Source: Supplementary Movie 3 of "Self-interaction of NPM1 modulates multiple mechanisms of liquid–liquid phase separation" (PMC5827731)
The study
The authors mix purified recombinant proteins in vitro, with no cells present, to study how NPM1 phase separates with partners found in the nucleolus. They compare full-length NPM1 with versions lacking parts of the protein. One partner is SURF6-N (residues 1-182 of the nucleolar protein SURF6), which carries several arginine-rich motifs.

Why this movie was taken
It is one of three matching time lapses, one per NPM1 version. Here it is NPM1 N188, which lacks the C-terminal nucleic acid-binding domain and the neighbouring basic B2 tract. 20 µM NPM1 N188 and 20 µM SURF6-N are mixed in 10 mM Tris, 150 mM NaCl, 2 mM DTT, pH 7.5. The single grey channel is SURF6-N labelled with AlexaFluor 647; NPM1 is not shown. Bright round objects are protein droplets. Spinning disk confocal, 63x oil objective, imaged at a coated coverslip surface. The printed clock runs from 00:00 to 06:33, read as min:s, about 1 s per frame. Scale bar 10 µm.

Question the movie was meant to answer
How do the droplets made with this truncated NPM1 behave over time near the coverslip, and what does that say about their physical state?

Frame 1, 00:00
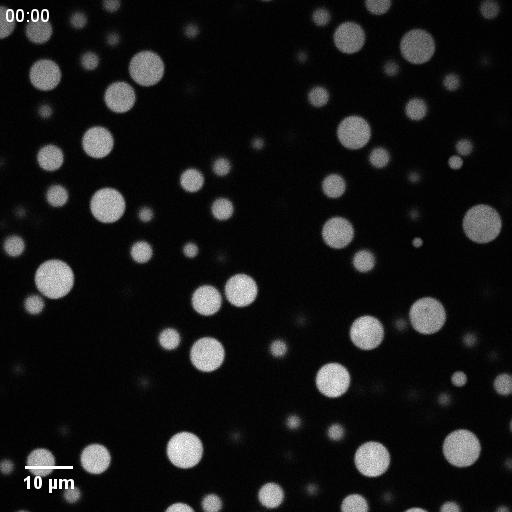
NPM1 normally forms pentamers through its N-terminal domain, so each assembly displays many acidic tracts. SURF6-N carries several arginine-rich motifs that can bind those tracts. This many-to-many electrostatic binding can cross-link the two proteins into a condensed phase, a simplified model of how NPM1 helps organise the nucleolus's granular component. N188 keeps the pentamerisation domain and acidic tracts but has lost the basic B2 tract and nucleic acid-binding domain, and so probably most of the NPM1–NPM1 contacts that B2 could make with acidic regions. The experiment asks whether condensates held mainly by NPM1–SURF6 contacts flow, fuse and settle like liquids.

Phase separation has already happened: labelled SURF6-N is concentrated in separate droplets, leaving the solution between them nearly dark. The droplet sections reach about 8 µm across and are smoothly circular and evenly filled, as expected where surface tension rounds a well-mixed phase. Roundness alone does not prove fluidity, since a droplet could harden after rounding; fusion is the better test. Some neighbours look almost in contact yet stay separate, perhaps because they lie at different heights. The small, blurred, dimmer discs are probably droplets cut off-centre or out of focus, so apparent size is not a reliable measure of volume.

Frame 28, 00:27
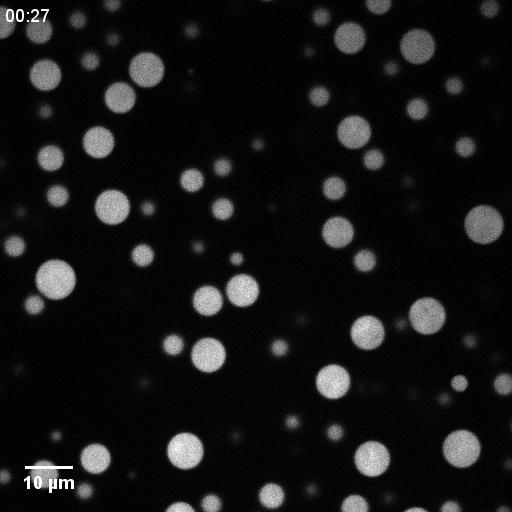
The condensates behave like a liquid in their first clear test. Two small neighbouring droplets, roughly 2.8 and 3.4 µm across, are separate at 00:04, and at 00:05 one round droplet of about 4 µm remains. It grows at the very moment its neighbour goes, keeps the new size, and matches their combined volume, so this is coalescence and not a loss of focus. Full rounding within about a second suggests that the NPM1 N188–SURF6-N contacts break and re-form fast enough for surface tension to drive rapid flow.

Elsewhere, small droplets wander and drift in or out of focus, as expected from Brownian motion and perhaps settling; one has appeared beside a large droplet without yet merging. Most large droplets barely move, shifting about 0.1 µm, probably because they adhere weakly to the coverslip. At least one has still shifted about 1 µm, so not all are firmly pinned. Close neighbours remain distinct, which probably reflects a lack of contact more than an inability to fuse.

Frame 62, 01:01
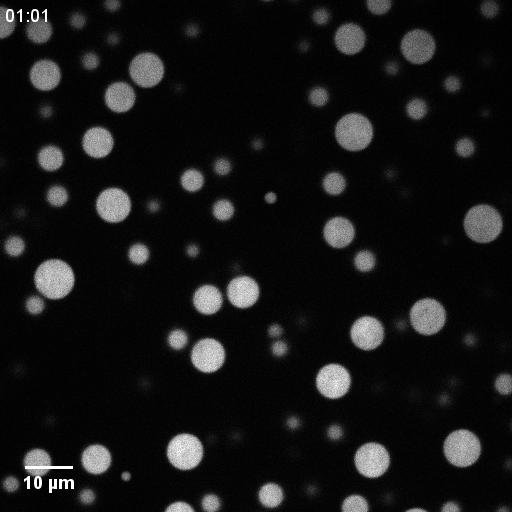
The condensate flows again, this time in a larger pair. A droplet about 6.8 µm across and its roughly 4 µm neighbour are still distinct at 00:42. At 00:43 the neighbour is gone and one almost round droplet of about 7.8 µm remains, a size it keeps through 01:01. Lasting growth at the moment the partner is lost means fusion. The new section exceeds the roughly 7.2 µm expected from the two discs, probably because the smaller droplet rested lower and was cut off-centre. Merging and near-complete rounding take about a second, so SURF6-N and N188 rearrange quickly even without B2 and the nucleic acid-binding domain.

The merged droplet is first displaced about 0.5 µm toward its lost partner, then returns within a second to where the larger one sat. A free droplet would stay at the shared centre of mass, so the larger one was probably held at its base by the coverslip and pulled the merged body back.

Other small droplets fade without any neighbour growing, so they probably drifted out of focus. The one noted beside a large droplet did this too, rather than fusing.

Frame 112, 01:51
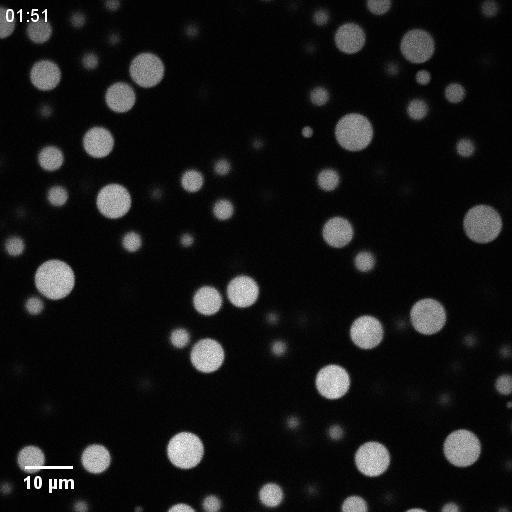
The system shows no clear fusion between visible partners in this interval. The large condensates keep a round outline and close pairs stay about 1 µm apart, so there was little contact to test their fluidity. One droplet's section does jump from 7.4 to 7.6 µm within a second at 01:16 and stays larger, so it probably absorbed a small droplet lying out of focus. The other large droplets change by only about 1%, so transfer of protein from small to large droplets through the solution must be slow, if it happens at all. Fusion remains the only clear route to coarsening so far.

Smaller droplets are still mobile: one about 4 µm across drifts nearly 3 µm, well within what Brownian motion allows. One near the central pair swells and brightens by 01:09, then fades with no neighbour growing, as expected if it bobbed through the focal plane. Most droplets around 7 µm move only about 0.1 µm in 50 s, far less than I would expect from wall drag alone, which makes adhesion to the coverslip likely. One still shifts almost 1 µm, so the hold varies.

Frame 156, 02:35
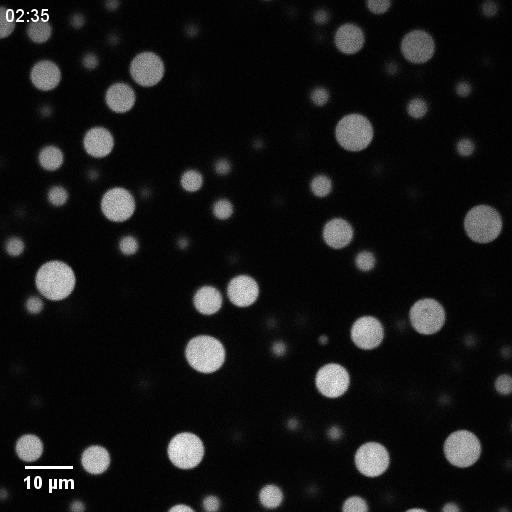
The condensate fuses again, and this time the flow is caught just before it finishes. A droplet about 7 µm across and its roughly 3.5 µm neighbour stay close but distinct until 02:34. At 02:35 a single droplet, about 8.4 by 7.6 µm, remains. Its elongation, roughly along the line between the former partners, shows late relaxation by surface tension, which needs SURF6-N and N188 contacts to keep breaking and re-forming. The section exceeds the 7.2 µm expected from the two discs, probably because the smaller droplet rested lower and was cut off-centre.

The pair sat side by side for over 40 s, then merged within about a second, so the wait was probably for contact rather than slow flow. The central pair still keeps its gap of just over 1 µm.

Another small droplet arrives between two large ones from about 01:55, then dims after 02:19 without either growing. It is still there as a faint disc at 02:35, closer to one of them, so it has probably sunk below this plane rather than fused or drifted away. A droplet nearly 6 µm across drifts over 2 µm, so adhesion cannot be holding all the larger ones.

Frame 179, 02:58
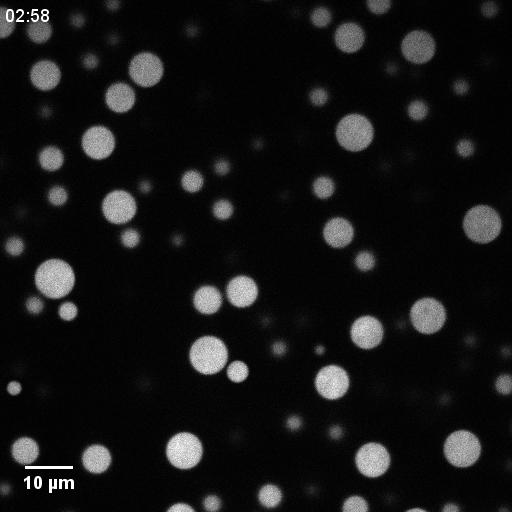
The merged condensate finishes relaxing: the slight elongation at 02:35 is gone by 02:36, leaving a round droplet about 7.9 µm across. Its centre has drifted back over a few seconds to where the larger parent sat, as if its base were held by the coverslip.

A second fusion follows at 02:54. The small droplet that had hovered between two large ones, now a faint disc, disappears against one about 6.2 µm across, which stretches toward it and is round and 6.9 µm across by 02:55. That growth is more than the faint disc's section could supply, so the small droplet was probably resting low, with most of its volume below this plane. Two dimmer fusions also occur: at 02:39 and 02:55 small discs each gain size and brightness in one step as a fainter blur beside them goes.

The solution also seems to be delivering new droplets to the imaged layer. Two, about 3.8 and 4.4 µm across, sharpen over roughly 10 s from faint blurs beside large droplets, and a third of about 3 µm appears by 02:58. The authors describe these droplets as raining from the bulk onto the coverslip, which fits. Neither newcomer beside a large droplet has merged; visible gaps near 1 µm suggest they have not yet touched.

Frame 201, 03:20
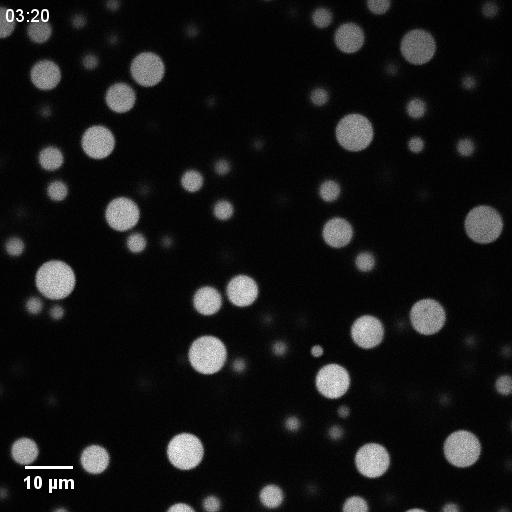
The condensates show no fusion between visible partners in this interval, but one probably absorbs a droplet hidden from this plane: its section jumps from 7.0 to 7.3 µm within a second at 03:10 and stays larger. The small droplets keep travelling through the imaged layer. The two newcomers beside large droplets shrink and dim from about 03:05 but remain faint beside their partners at 03:20, while both partners stay about 8 µm across. They have therefore slipped out of focus without merging.

This is what settling would look like: a small droplet resting on the coverslip has its centre lower than a large one, so it sharpens and then fades as it sinks past this plane. Several faint, nearly stationary discs may be such rested droplets. Brownian bobbing could still contribute. Two more small droplets arrive, at about 03:09 and 03:16, the first dimming again by 03:20.

One droplet about 7 µm across moves roughly 1.6 µm, and its smaller neighbour shifts a similar distance in a broadly similar direction without touching it, perhaps coupled through the fluid. Most large droplets move only about 0.1 µm, so the coverslip's hold still looks uneven.

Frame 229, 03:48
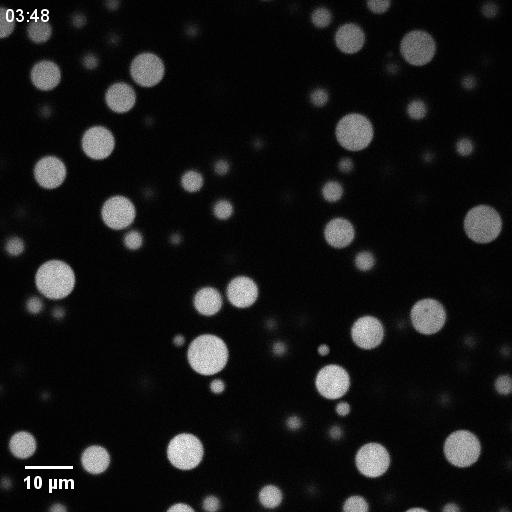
The condensates resume fusing, with two clear mergers. Two neighbours, about 5 and 4 µm across, draw into line and stay distinct until 03:47; at 03:48 one round droplet about 6.7 µm across lies between their former positions, close to their shared centre of mass. Both partners therefore flowed together, with neither firmly held, unlike the fusion centred on the larger droplet at 00:43. Complete rounding within about a second again implies rapid rearrangement of SURF6-N–N188 contacts.

The section exceeds the 5.7 µm expected from the two discs, probably because both were cut off-centre. That fits small droplets resting low on the coverslip.

The other merger is caught in progress. One of the newcomers that had dimmed beside an 8 µm droplet is still a faint disc at 03:35; at 03:36 the large droplet bulges toward it into a body about 9.1 by 8.0 µm, and by 03:37 it is round and 8.4 µm across, a lasting size. It then returns to its former centre. The newcomer had therefore stayed beside its partner below this plane, which strengthens the settling idea. Two other small droplets arriving beside it remain separate, and the central pair keeps its gap.

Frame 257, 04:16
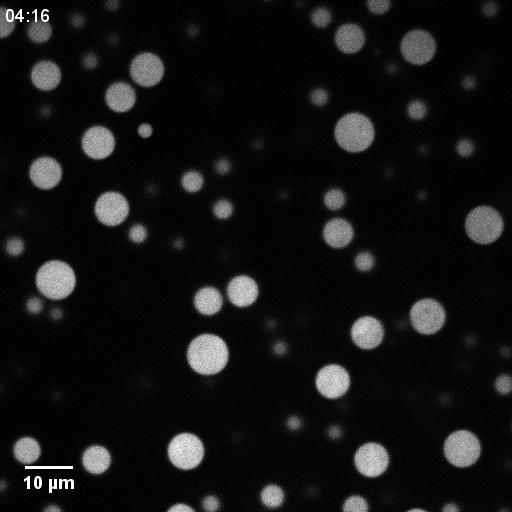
The condensates fuse twice in this interval. A small droplet sharpens beside one about 7.7 µm across, reaching about 4 µm by 03:55, then shrinks and dims to about 3 µm, probably sinking, while staying alongside. It is still separate at 04:04; at 04:05 it is gone and its partner is round and 8.2 µm across, a size it keeps through 04:16. Growth this fast again favours SURF6-N–N188 contacts that exchange quickly enough for flow.

The two small droplets near the 8.4 µm condensate behave differently. One brightens to nearly 3 µm, is joined to the condensate at 03:55, and by 03:56 has been absorbed, leaving a round section of about 8.5 µm that lasts. The gain is small, but it comes in a single step with the visible bridge, so this is fusion. The other dims over several seconds without contact and lingers as a faint blur against the large droplet, so it has only left this plane.

One pair drifts apart, its centres separating by about 1 µm, while another closes to a gap near 2 µm without touching. Such opposite outcomes suit random Brownian encounters better than attraction between neighbours.

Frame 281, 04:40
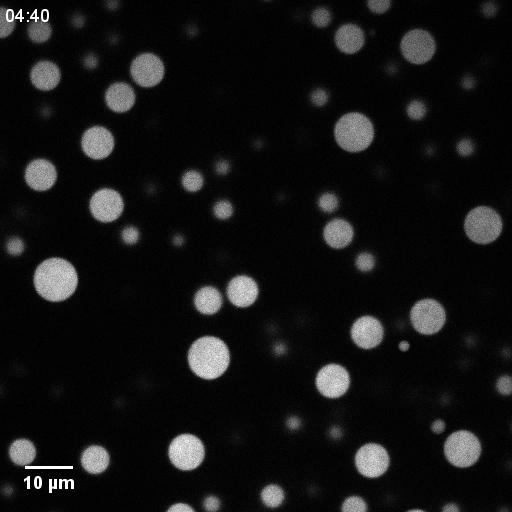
The condensates coalesce in a two-step sequence. At 04:21 two dim droplets still lie beside the 8.1 µm condensate, one of them the newcomer that had arrived and dimmed there earlier. At 04:22 a single brighter one, about 4.6 µm across, takes their place between them, so the two have fused. It sits almost touching the large condensate until 04:24; at 04:25 it is gone and the condensate is nearly round and about 9.05 µm across, a lasting size. Both steps exceed what the sections predict, as expected if the small droplets rested low. Merging and rounding took about a second, so SURF6-N–N188 contacts still rearrange quickly. The merged centre first shifts about 1 µm toward the lost partner, then springs back by 04:27, which favours adhesion at the larger droplet's base.

Another condensate, about 8.5 µm across, steps up to nearly 8.8 µm at 04:40 as a faint blur beneath its edge disappears, so it has probably absorbed a small droplet that had earlier dimmed beside it.

Several other droplets shift 1–1.5 µm in a shared direction while neighbours stay still. Weak flow may therefore be carrying the unpinned ones, in addition to Brownian motion. Two small droplets come into focus.

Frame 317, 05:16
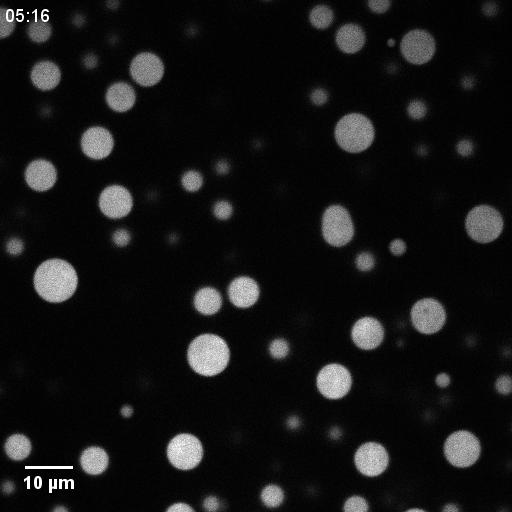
The condensates fuse again, and this time the flow is caught midway. A droplet about 6.1 µm across and its 4.1 µm neighbour, still distinct at 05:15, are one smooth oval at 05:16, stretched along the line that joined them with an aspect ratio of about 1.3. The neck has already filled within a second, so surface tension is now rounding the merged body as SURF6-N–N188 contacts exchange. Its centre lies about 1.4 µm from the larger partner's, toward the lost neighbour.

Fusion also continues among droplets lying out of focus. Near the 8.8 µm droplet, two faint blurs are replaced at 04:41 by one brighter droplet, about 4.2 µm across, that stays in focus; a larger droplet resting on the coverslip would have its centre nearer this plane. At 04:44 another droplet steps from 4.0 to 4.9 µm as a blur beside it goes, and at 04:47 one grows from 7.0 to 7.3 µm as a faint glow at its edge disappears.

A 7 µm droplet and its smaller neighbour shift about 2 µm in opposite directions, weakening my shared-flow idea. Another small droplet vanishes at 05:03 beside an unchanged 7.6 µm one, so it probably left focus.

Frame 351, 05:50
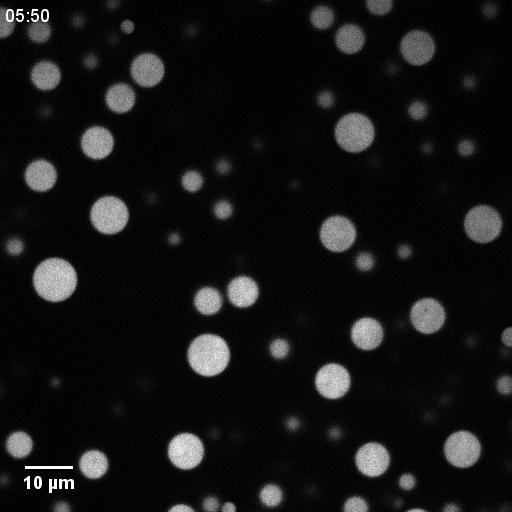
The condensate caught mid-fusion finishes rounding: the oval of 05:16 is already circular at 05:17 and stays about 7.5 µm across, so surface tension completed the flow within about a second. Its centre also springs back 1.4 µm, to where the larger partner had been by 05:18, so that partner was probably held by the coverslip.

A second fusion follows. A dim droplet, about 3 µm in section, drifts nearly 3 µm while staying beside a 6.9 µm droplet. It is still separate at 05:41; at 05:42 the two are one tapered body, and by 05:43 it is round and about 7.9 µm across. The two sections predict only about 7.2 µm. The excess suggests the small droplet was really about 5 µm across, resting low and cut off-centre. Here the merged centre shifts about 1.8 µm toward the lost neighbour and does not spring back; it moves about another micron by 05:50. This droplet is therefore not firmly held, although its larger parent had hardly moved since 05:17.

Several small droplets sharpen, and others fade without a neighbour growing, including one that brightens and then dims within about 20 s, as expected of bobbing through focus. The central pair stays apart.

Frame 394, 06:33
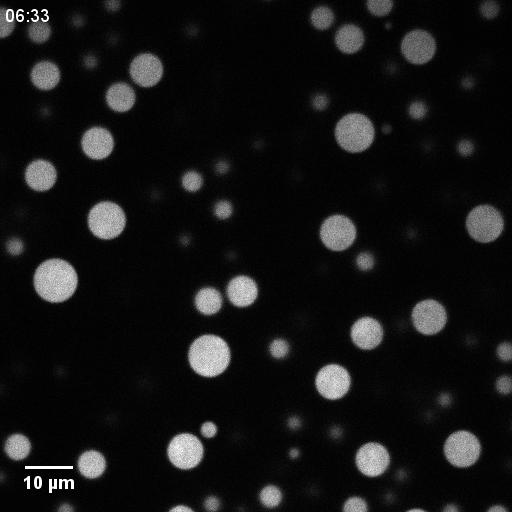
The condensates show no fusion between visible partners as the movie ends. One dim, stationary droplet at the field's edge steps from about 2.2 to 3.7 µm and brightens at 06:23, then keeps that size, so it probably merged with a partner out of view or out of focus. A droplet about 3 µm across comes into focus by 05:57 beside one 7.4 µm across, dims around 06:10–06:19, then sharpens again by 06:26. Its partner stays the same size and a gap just over 1 µm remains at 06:33, so it is bobbing through the focal plane without touching. For this droplet, fading and returning fits Brownian motion better than steady settling. Other small droplets appear, or fade without a neighbour growing. The central pair never closes its gap of just over 1 µm.

A droplet about 8 µm across creeps roughly 1.3 µm while similar-sized ones barely move, so the coverslip's hold remains uneven.

Across the movie, merged droplets rounded within about 1–2 s both early and late. SURF6-N and N188 therefore form a condensate that stays liquid for at least six minutes, without visible hardening. Coarsening seems limited by rare contact, not by slow flow. How full-length NPM1 compares cannot be judged from this movie alone.

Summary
NPM1 N188 pentamers present many acidic tracts that arginine-rich motifs in SURF6-N can bind, and this many-to-many binding probably holds the condensate together. In full-length NPM1 the basic tracts, especially B2, compete for those acidic tracts and add NPM1–NPM1 contacts [PMC6265330]. By 00:00 labelled SURF6-N is already concentrated in round droplets up to about 8 µm across, so the movie follows condensates after they have formed.

The droplets coarsen through repeated fusion. Clear mergers occur at 00:05, 00:43, 02:35, 02:54, 03:36, 03:48, 03:55, 04:05, 04:22, 04:25, 05:16 and 05:42. Sudden, lasting growth steps at 01:16, 02:39, 02:55, 03:10, 04:40, 04:41, 04:44, 04:47 and 06:23 are probably fusions with droplets lying out of focus or out of view. Surface tension rounds the merged bodies within about 1–2 s, so molecular contacts must break and re-form quickly.

Small droplets wander and several sharpen, then dim beside large ones and later fuse with them, as expected of droplets raining onto the coverslip. Most large ones move only about 0.1 µm between notes. Close neighbours often stay separate, so contact limits coarsening more than flow does. Droplets remain round through 06:33, with no visible hardening.

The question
These condensates behave as liquid droplets. They stay round, fuse on meeting and relax to circles, with no slowing between 00:05 and 05:43. The strongest evidence is the shapes caught in mid-flow at 02:35, 02:54, 03:36, 05:16 and 05:42, each round one second later. The oval at 05:16 loses an aspect ratio of 1.3 within a second, which puts the ratio of viscosity to surface tension below roughly 0.1 s per µm. Near the coverslip some droplets are mobile and others held.

The movie answers clearly that this mixture is liquid, but viscosity and surface tension cannot be separated and NPM1 itself is unseen. In the matching full-length movie, merged droplets stay elongated for several seconds and many settled ones are irregular (median aspect ratio about 1.07, against 1.01 here and for N240). Removing both regions therefore probably gives a more fluid or less strongly adhering condensate, though full-length droplets are also larger, and the similarly round N240 droplets suggest that losing the nucleic acid-binding domain may be enough.

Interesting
1. Coverslip hold differs between similar droplets. After fusing at 00:43, 02:35, 03:36, 04:25 and 05:16 the merged droplet is displaced toward its lost partner, then springs back within a few seconds to the larger parent's position; after 05:42 it moves about 1.8 µm and does not return. Patchy adhesion at the base is likely (moderate confidence). Tracking droplets on different coatings, with z-stacks to measure contact angles, would test it.

2. Sections of unfused droplets shrink smoothly between 00:00 and 06:33, by about 0.2 µm for 8 µm droplets, 0.4–0.5 µm for most near 6 µm and 0.6–0.7 µm for most near 4 µm. The large ones lose no more than about 8% of their brightness, so bleaching explains little of the stronger dimming of small ones. Slight focal drift relative to droplets resting on the coverslip is likeliest, with gradual wetting possible. Slow loss of protein to larger droplets would look similar, so exchange through solution is not excluded (low confidence in any one cause). Z-stacks measuring true volumes, with a reference bead for focus, would decide.

3. The central pair keeps its gap of just over 1 µm throughout, its centres staying about 7.3–7.7 µm apart, yet other pairs merge within a second or so of contact. Pinning probably prevents their meeting; long-range charge repulsion seems unlikely at this salt (moderate confidence). Pushing pairs together with optical tweezers at several salt concentrations would distinguish these.

